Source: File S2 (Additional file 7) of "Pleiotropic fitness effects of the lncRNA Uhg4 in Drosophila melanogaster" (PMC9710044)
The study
Uhg4 encodes a long noncoding RNA of unknown function that hosts seven small nucleolar RNAs. The authors used CRISPR-Cas9 to delete its promoter region and first exon in inbred wild-derived lines, then compared deletion flies with their wild-type controls in a range of whole-animal traits and in gene expression.

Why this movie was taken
It puts one male of a representative deletion line, 208-ΔG (made in the inbred line DGRP_208), beside one wild-type male so that their outward appearance can be compared. File S1 is the matching movie of females. Both flies are awake in a round, clear-walled dish, filmed in ordinary colour under visible light; there is no fluorescent marker or stain. It is a single view, not split into panels. The deletion fly is to the right of the wild-type fly throughout. No clock or scale bar is printed, and frame interval and magnification are not stated. Many frames in the file are repeats.

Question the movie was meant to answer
Do the two males differ in any visible way in body form or posture, and if so, how?

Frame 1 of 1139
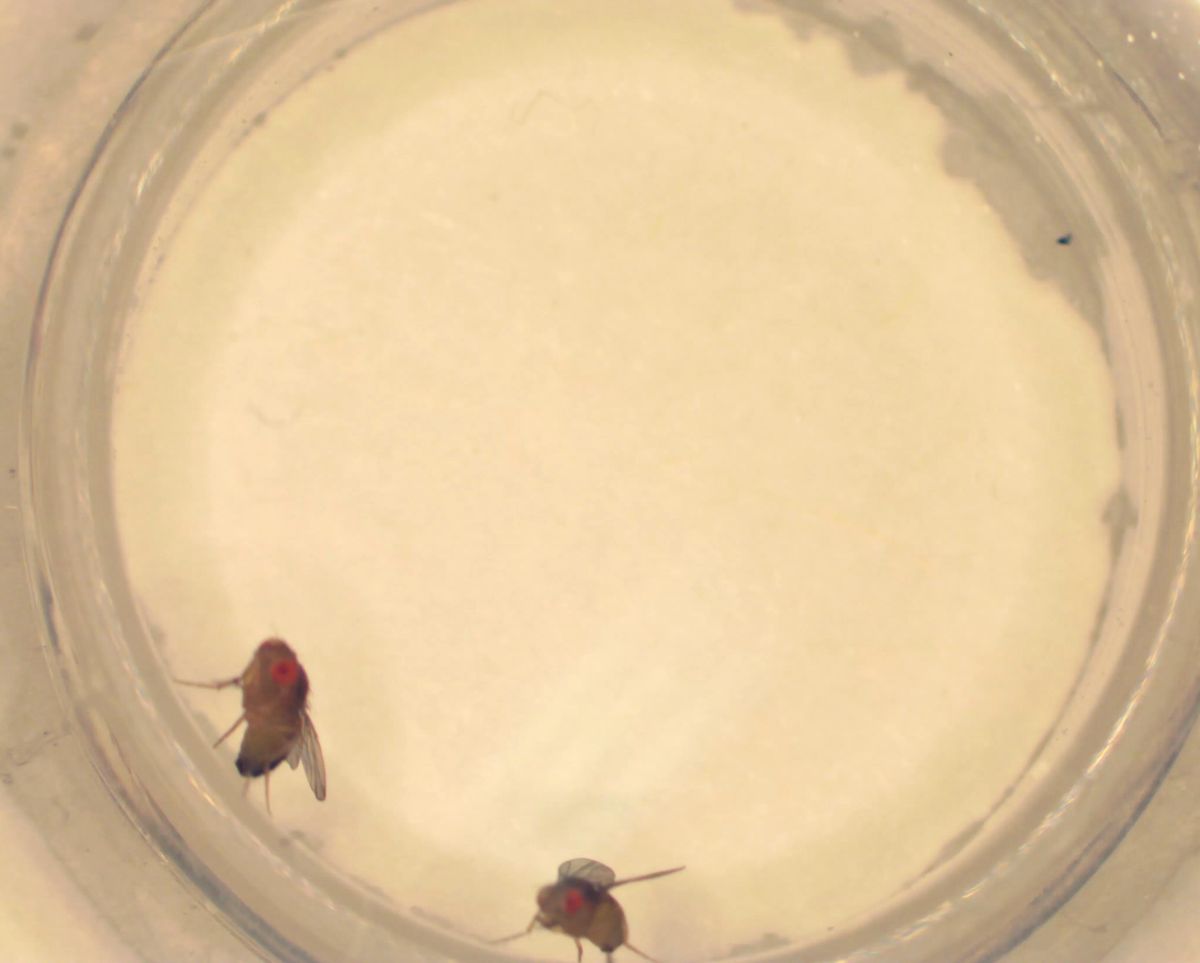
An adult male fly holds its wings through a hinge of small cuticle plates, set by direct flight muscles and their motor neurons. At rest these fold both wings flat over the back, while the large indirect muscles that power flight stay quiet. The movie asks whether body form or posture changes when Uhg4 loses its promoter and first exon. The deletion could act through the long noncoding RNA itself or through its hosted snoRNAs, a class that mostly guides chemical modification of ribosomal RNA; this movie cannot separate the two.

Both males are upright on their legs at the dish edge, seen roughly side-on. The wild-type male keeps his wings swept back along the abdomen, whose dark tip is the normal male pigmentation. The 208-ΔG male instead holds his wings away from the body, one raised broadside above the thorax and the other sticking out behind, clear of the abdomen. His eyes are red and pigmented, and his head, thorax and legs look grossly normal. The wings look fully expanded, so the difference probably lies in the hinge, its muscles or their neural control. One frame cannot exclude a passing movement such as grooming or a wing display; a lasting defect should persist as he walks.

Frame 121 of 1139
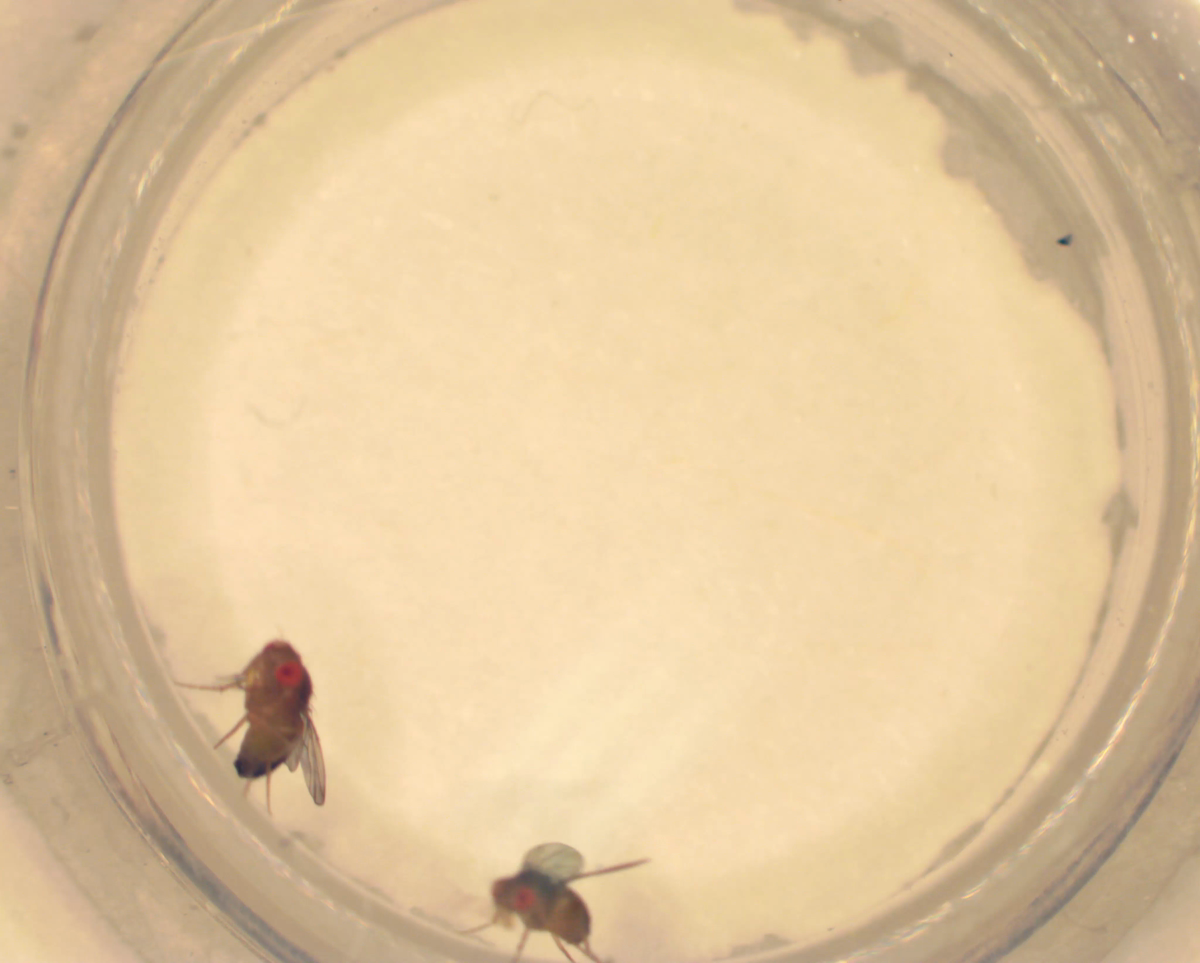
The 208-ΔG male walks while his wings stay out, the first evidence that this is a held posture and not a passing movement. He stands nearly still for most of the interval, then steps forward along the dish edge toward the wild-type male. One wing remains broadside above the thorax and the other juts out behind, at nearly the same angles to his body. He stays upright as he moves, so the leg muscles and their motor circuits work at least grossly, and the fault, if it is one, is probably confined to the wing hinge, its steering muscles or their control. His legs are not reaching for the wings, which argues against wing grooming. A wing threat is harder to dismiss, because he faces another male and the frame interval is unknown.

The wild-type male stays in place and moves his forelegs in front of his head, probably grooming, while his wings remain swept back. His folded posture therefore holds during other activity.

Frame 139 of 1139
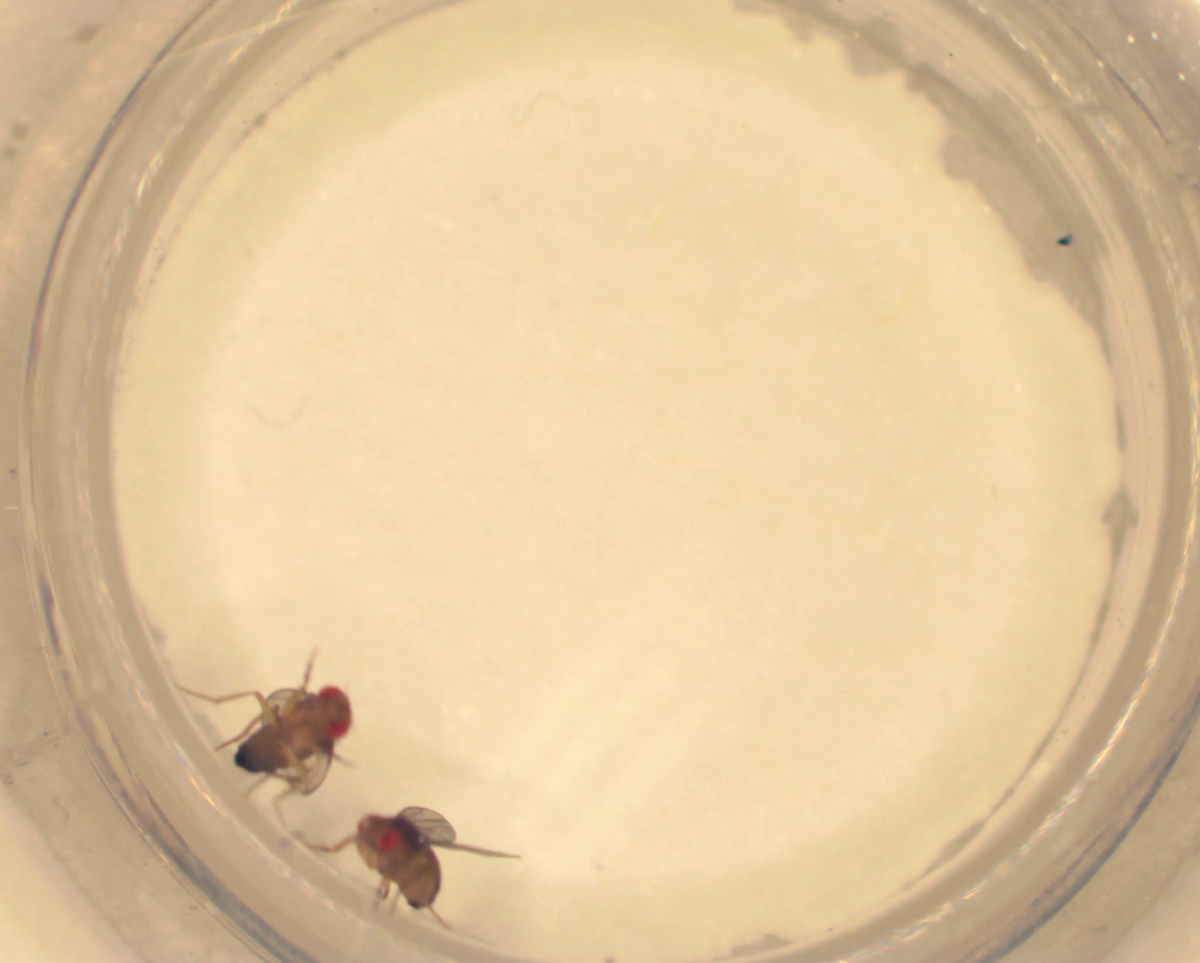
The 208-ΔG male closes in on the wild-type male and his wings stay out, strengthening the case for a held posture. As he walks and turns, the wings swing round with his thorax rather than folding back over the abdomen, as expected if the hinge or its steering muscles fail to bring them to rest. He reaches a foreleg toward the other male. In Drosophila, foreleg taste hairs sense cuticular pheromones on contact, so he may be sampling his neighbour, though touch cannot be confirmed. A threat is still possible with another male so near, but the wings were already out before he approached.

The wild-type male probably responds to the approach: he shifts his head toward the newcomer, then twists sharply with legs splayed. Wing edges now show on both sides of his body, either a brief wing opening or the folded wings seen as he rolls. Only their later position can show whether he refolds them.

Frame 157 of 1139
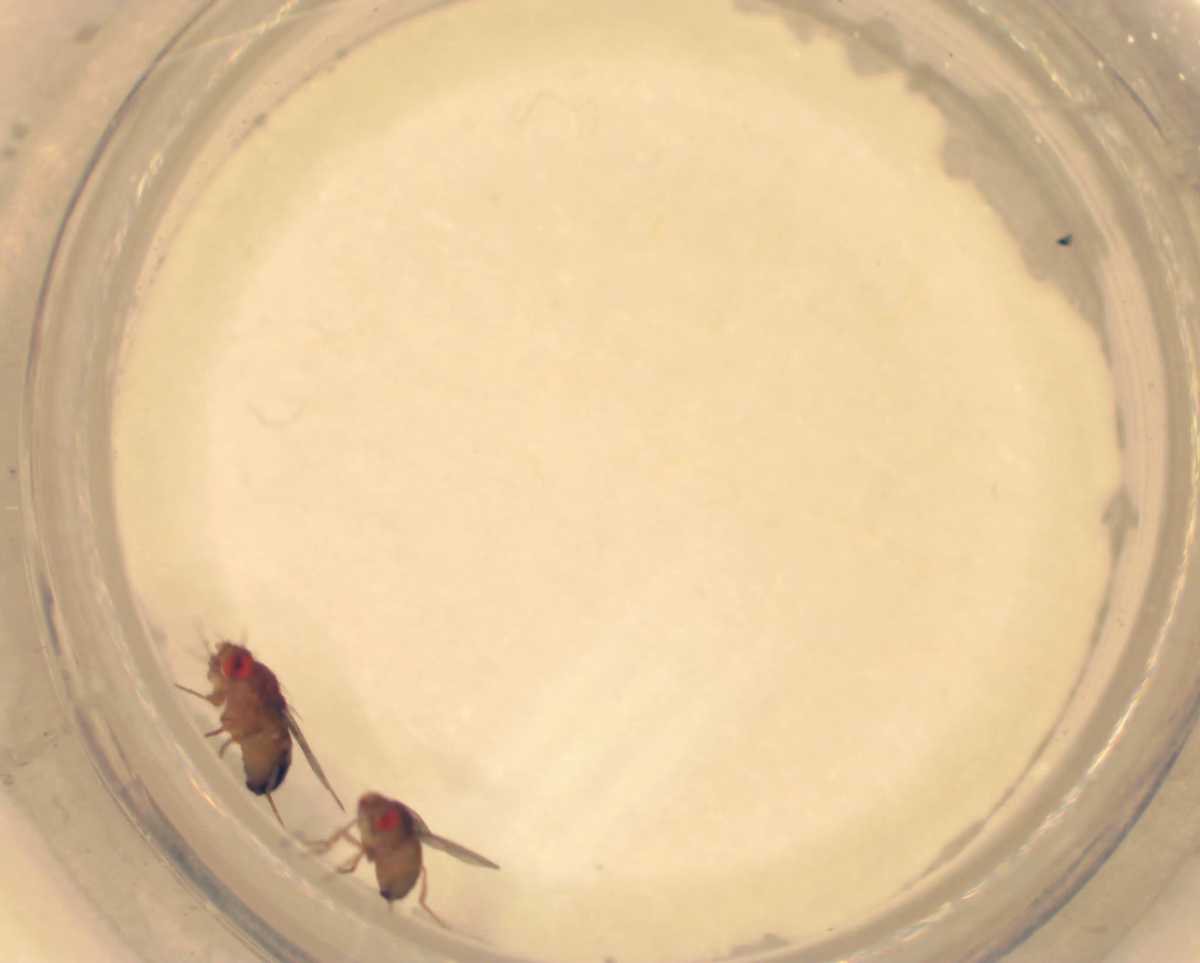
The wild-type male recovers from his twist and brings his wings back together, so his hinge and steering muscles restore the resting position after a disturbance. He first rights himself against the dish edge with his wings trailing behind him, then turns his head away from the other male. Seen from the side, his wings now form one narrow blade angled back past the abdomen tip. The splayed look earlier was therefore temporary, whether he had opened his wings or simply rolled.

The 208-ΔG male holds still through most of this, then shifts his body close behind his neighbour, forelegs still forward. His raised wing no longer shows broadside, and a single blade juts out behind, at a wider angle from the abdomen than in the wild type. Either he has lowered that wing, or a slight roll lines both wings up in this view. Lowering would mean that the hinge still moves, favouring faulty resting control or a wing display over a rigidly fixed hinge.

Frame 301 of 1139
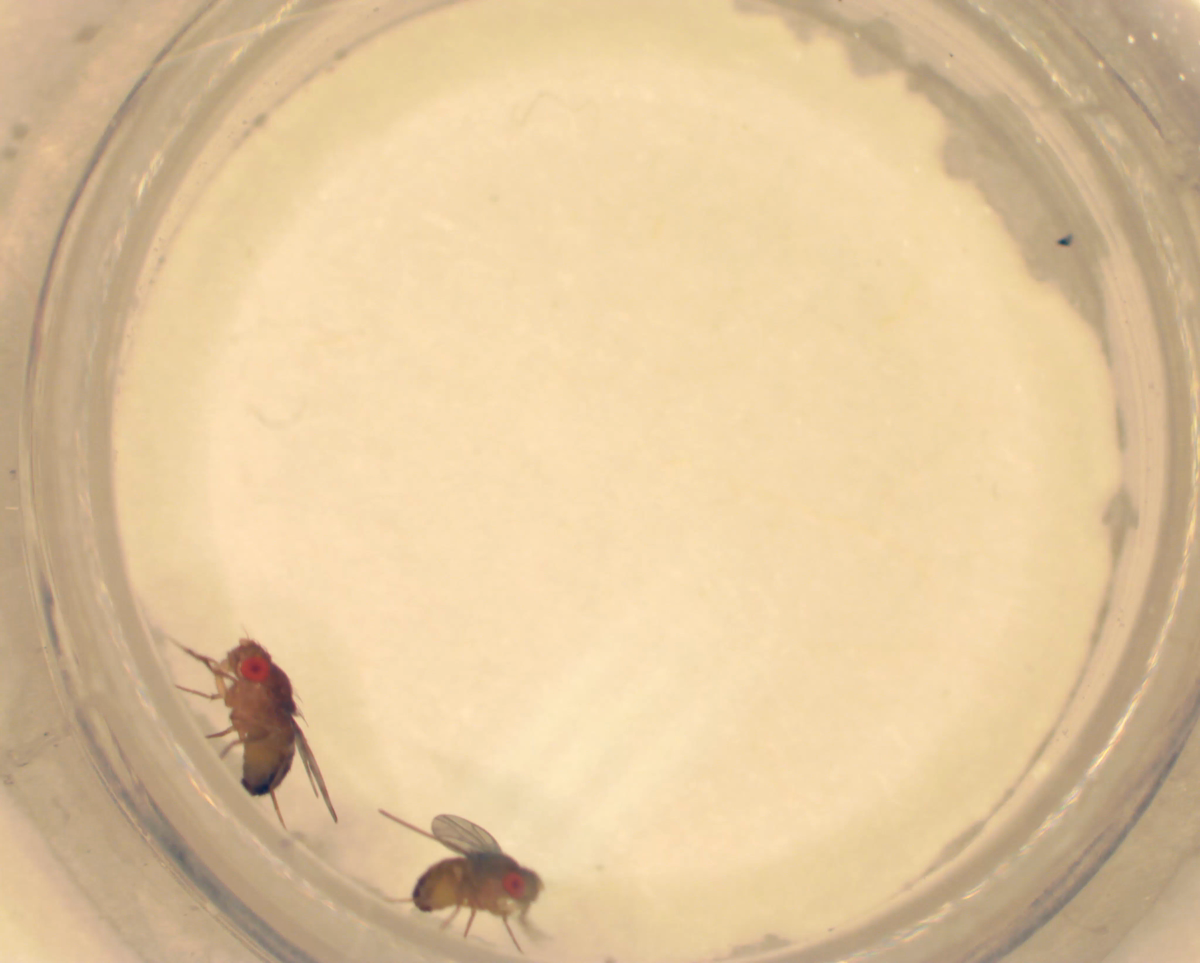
The 208-ΔG male turns his back on the other male and still does not fold his wings, which makes a threat display aimed at his neighbour unlikely. As he pivots he briefly faces the viewer, with one wing standing up and the other out to the side. Once turned away, he again shows one blade broadside above the thorax and the other jutting up and back, and he keeps them there for the rest of the interval. The single blade seen earlier was therefore probably two wings lined up in that view, so the evidence for a lowered wing is weak.

He then stays in place while his forelegs shift below and ahead of his head, probably grooming. The wild-type male also sweeps his forelegs over and in front of his head, with his wings trailing close along his abdomen. Similar foreleg activity with different wing posture points to a local fault in the hinge, its muscles or their control, although the movie cannot say which.

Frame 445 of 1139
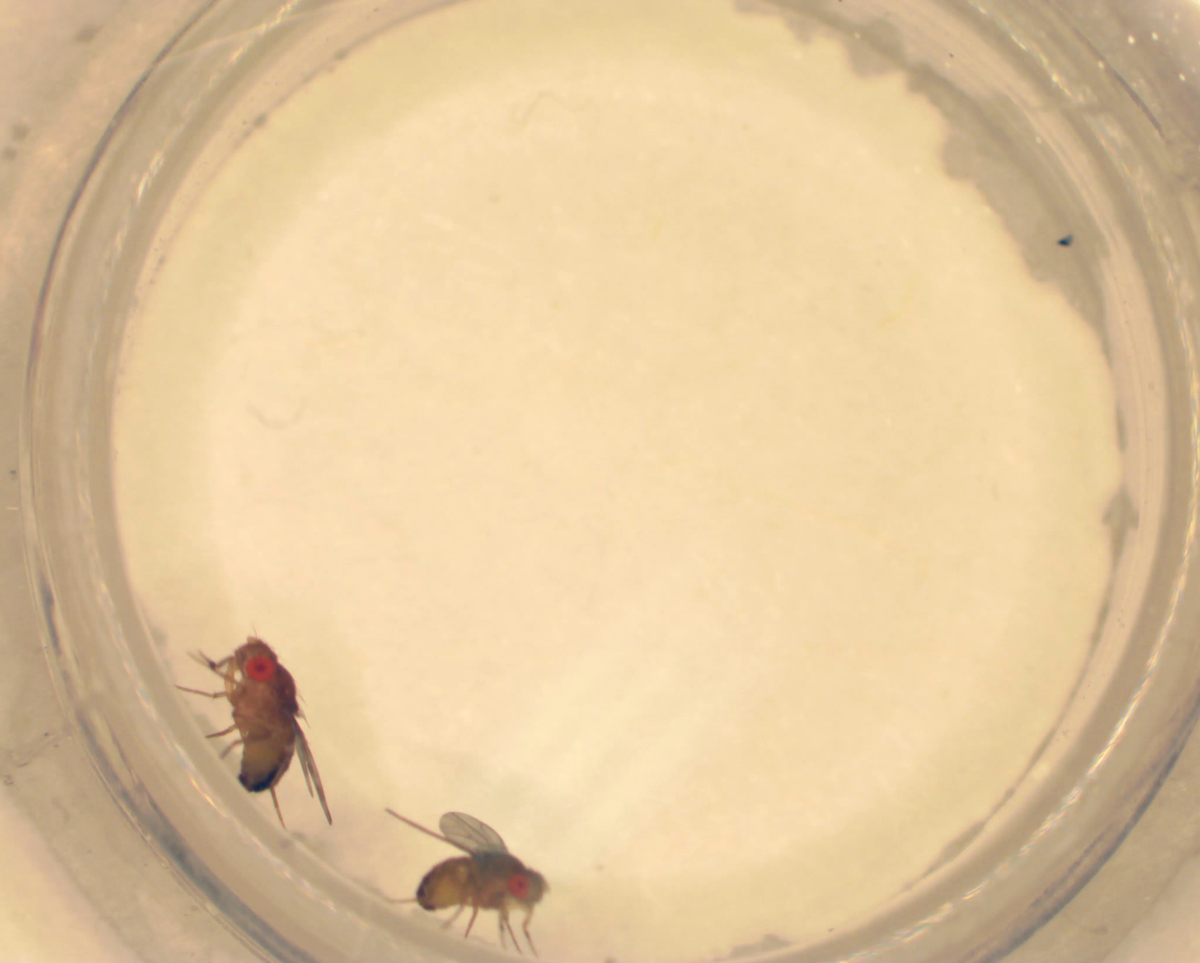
The wild-type male is in a grooming bout, and his wings stay folded throughout. His forelegs alternate between reaching over the head and meeting in front of it, matching the head sweeps and leg rubbing by which flies clean the eyes and antennae and then the legs themselves. He stands on his other legs, and his wings trail steadily behind, so motor circuits can drive vigorous foreleg movement without disturbing wing rest.

The 208-ΔG male faces away and probably grooms too at first: his forelegs meet below his head and come up to his face at least twice, and his head dips toward them. He then plants both forelegs and stands quietly for the rest of the interval. His wings stay out at nearly unchanged angles through both states, which fits an abnormal resting posture better than a display. Earlier notes focused on the hinge and steering muscles, but the indirect flight muscles also belong on the list: in other Drosophila, their overcontraction goes with upheld wings and loss of flight [PMC5633399]. Nothing here tests flight or shows the muscles.

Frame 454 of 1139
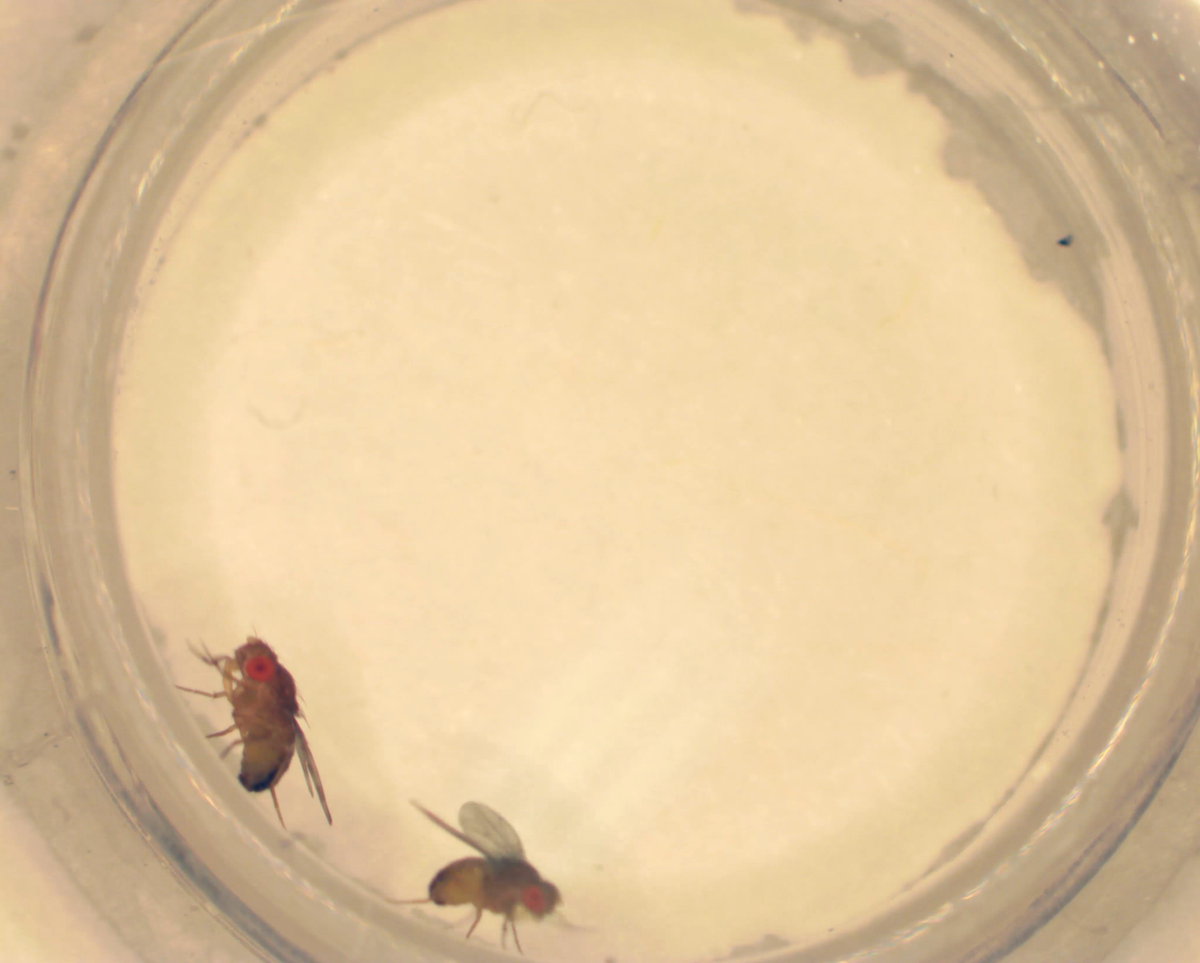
The 208-ΔG male breaks his long stand and starts a step, and his wings ride along with his thorax. He shifts forward about a tenth of a body length along the dish edge, away from the wild-type male. His head tips down, a blurred foreleg swings out ahead of it, and a hind leg trails with its foot planted while the body advances over it. That pairing of swinging and supporting legs suggests his walking circuits coordinate the legs at least grossly. Both wings tilt by roughly the same amount as his body, so most of their change probably comes from body pitch, with no sign of folding. Starting to walk therefore does not trigger wing closure, which again favours a held posture, but cannot separate a hinge fault from a muscle or nerve fault.

The wild-type male barely moves beyond a small foreleg shift, and his wings stay folded, so his neighbour's departure draws no visible response yet.

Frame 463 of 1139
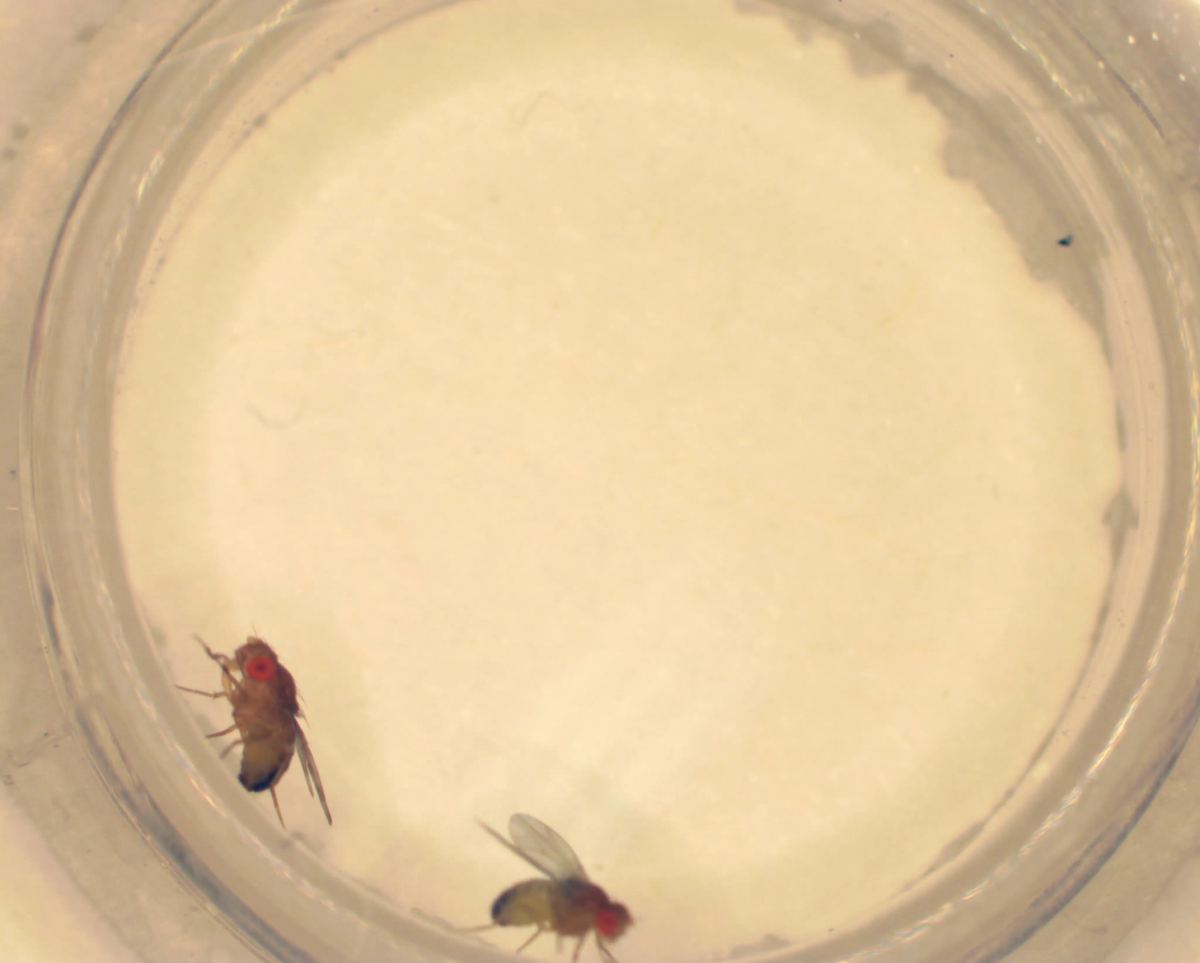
The 208-ΔG male is now in mid-stride along the dish edge, away from the wild-type male, and his wings still do not fold. He advances about half a body length, head low, with a hind leg still stretched out behind. The raised wing now leans further back and appears longer, closer to the other wing in this view. His body pitch has hardly changed, so a small turn or roll probably accounts for most of this, though slight wing movement at the hinge cannot be excluded. Both blades remain clear of the abdomen, as expected if the resting position itself is altered. A threat aimed at the other male fits poorly, because he is walking away from him.

His abdomen tip now shows plainly dark, so male-type pigmentation looks grossly preserved.

The wild-type male stays put with his forelegs shifting near his head, probably still grooming, and his wings stay folded. His neighbour's walking draws no visible response.

